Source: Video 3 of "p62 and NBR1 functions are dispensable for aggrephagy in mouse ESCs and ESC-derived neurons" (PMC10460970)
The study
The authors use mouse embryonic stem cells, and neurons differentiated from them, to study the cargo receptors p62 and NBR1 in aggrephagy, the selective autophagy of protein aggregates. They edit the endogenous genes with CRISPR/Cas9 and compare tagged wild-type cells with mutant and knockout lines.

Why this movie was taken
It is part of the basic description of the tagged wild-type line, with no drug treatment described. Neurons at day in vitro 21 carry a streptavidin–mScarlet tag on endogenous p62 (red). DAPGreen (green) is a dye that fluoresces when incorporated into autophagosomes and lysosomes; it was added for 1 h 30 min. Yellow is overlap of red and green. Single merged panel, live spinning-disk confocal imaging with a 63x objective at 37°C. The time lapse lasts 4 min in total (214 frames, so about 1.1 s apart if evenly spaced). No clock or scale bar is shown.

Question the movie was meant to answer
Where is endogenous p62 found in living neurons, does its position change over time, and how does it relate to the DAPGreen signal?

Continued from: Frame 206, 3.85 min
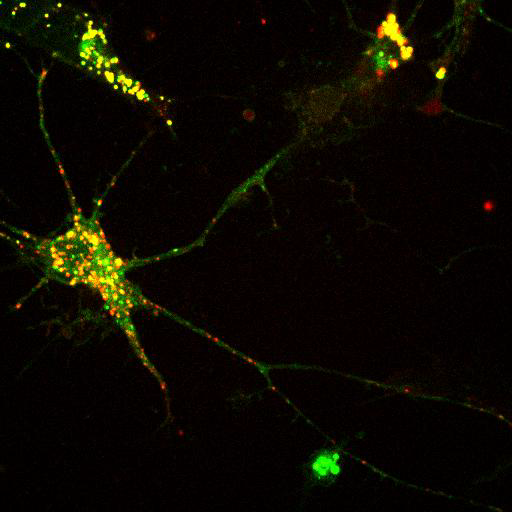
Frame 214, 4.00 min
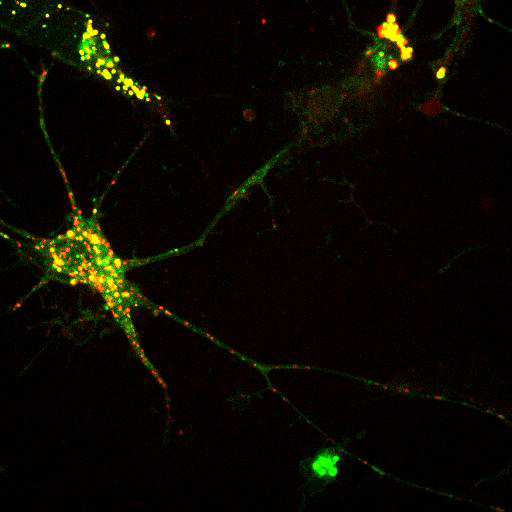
The neuron turns the p62 body in the process toward the faint neighbour outward once more, and sends another down the main distal branch. Beyond the bend, the returning p62 body meets a weaker body coming outward. From that point only one body is seen, about half again as bright in p62, and it runs outward for about half a soma width in some 7 s. The two may have joined or be travelling together, though better focus could also brighten it; its DAPGreen does not clearly rise. A p62 body nearer the base retreats and is lost there, while the DAPGreen organelle between them hardly moves.

In the branched process, the two p62 bodies that parted keep going: one runs past the branch point by more than half a soma width in about 8 s, the other moves inward by about half a soma width and stops. In the long process, p62 slides inward, undoing its recent outward creep. In the short process, the double-positive body slips back slightly, both labels together.

Across the movie, p62 stays mostly somatic and often double-positive, while a mobile minority shuttles along neurites. Clear capture of p62 by a DAPGreen organelle was never seen.

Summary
P62 is a cargo receptor: it gathers ubiquitinated proteins and links them to forming autophagosomes. This neuron kept most of its p62 in somatic puncta, many DAPGreen-positive, which mostly jostled locally; over the nucleus p62 signal fell by about 40% between 0.6 and 1.1 min, through movement or a shift of focus. A mobile minority travelled along neurites in runs, pauses and reversals, best explained by motors on microtubules. DAPGreen organelles moved both ways: one ran outward in the main distal branch, with p62 beside it for part of the way (0.19–0.69 min), and another left a side twig and headed somaward (0.69–1.46 min). In the process toward the faint neighbour, p62-rich bodies ran out and back past a slow DAPGreen organelle (0.53–2.08 min), and passed it repeatedly again from 2.87 min without visible capture. In the branched process, p62 ran beyond the branch point by 1.9 min and again from 2.7 min. Direction was set cargo by cargo.

Process tips differed. In the lowest process p62 receded from the tip from about 0.7 min, by roughly half a soma width by the end, leaving a thin process with little p62. In a short process p62 arrived, joined the tip body (about 1.1–1.3 min) and stayed.

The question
The movie answers location and movement clearly, and the DAPGreen relation partly. Endogenous p62 is punctate, concentrated in the soma and sparser along neurites. Its position changes: neurite puncta moved throughout, the fastest covering about a soma width in 8 s, while somatic puncta mostly stayed local. About 80–90% of somatic p62 puncta coincide with a DAPGreen peak, but crowding alone gives about half, and many are saturated. Nearly all large bodies in the elongated neighbour are double-positive. Along neurites p62 ranges from double-positive to dye-poor; the fast p62 bodies that were measured carried little DAPGreen, no more relative to p62 than red debris shows, and a few organelles are mainly DAPGreen. Some double-positive bodies moved as units (1.65, 2.50, 3.85 min). Overlap cannot show enclosure, and dye-poor p62 could sit in compartments the 1.5 h labelling missed. Delivery to lysosomes or degradation was not shown.

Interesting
1. The side twig looks short at 0.00 min, yet by about 3.3 min appears continuous with a distant neurite that was visible from the start. A DAPGreen organelle already entered from beyond its visible end at 0.45–0.69 min, and a faint thin line was there by about 1 min. So this is more likely an existing thin process coming into focus or filling with cytoplasm than outgrowth. I am fairly confident; a membrane marker and z-stacks would settle it.

2. Neurite p62 repeatedly passes DAPGreen organelles without stable association, though in the main distal branch the two travelled side by side before separating. Two p62 bodies also crossed without coalescing (about 3.75 min), while another seemed to gain p62 on meeting a weaker body (about 3.87 min). These may be condensates, or p62 on weakly labelled vesicles. I am sure of the passing, unsure of the identity. LC3 and LysoTracker co-imaging, correlative electron microscopy and p62 mutants that cannot oligomerise or bind LC3 would help. Dynein alone can drive both directions for late endosomes in dendrites (PMC10035078), so direction does not identify the motor.

3. Cells differ strongly: the elongated neighbour has rounded double-positive bodies, while the compact cell has intense DAPGreen and little p62. Cell type, health or flux could explain this. The difference is clear, its cause unknown. Cell-type and viability markers, plus bafilomycin treatment, would test it.

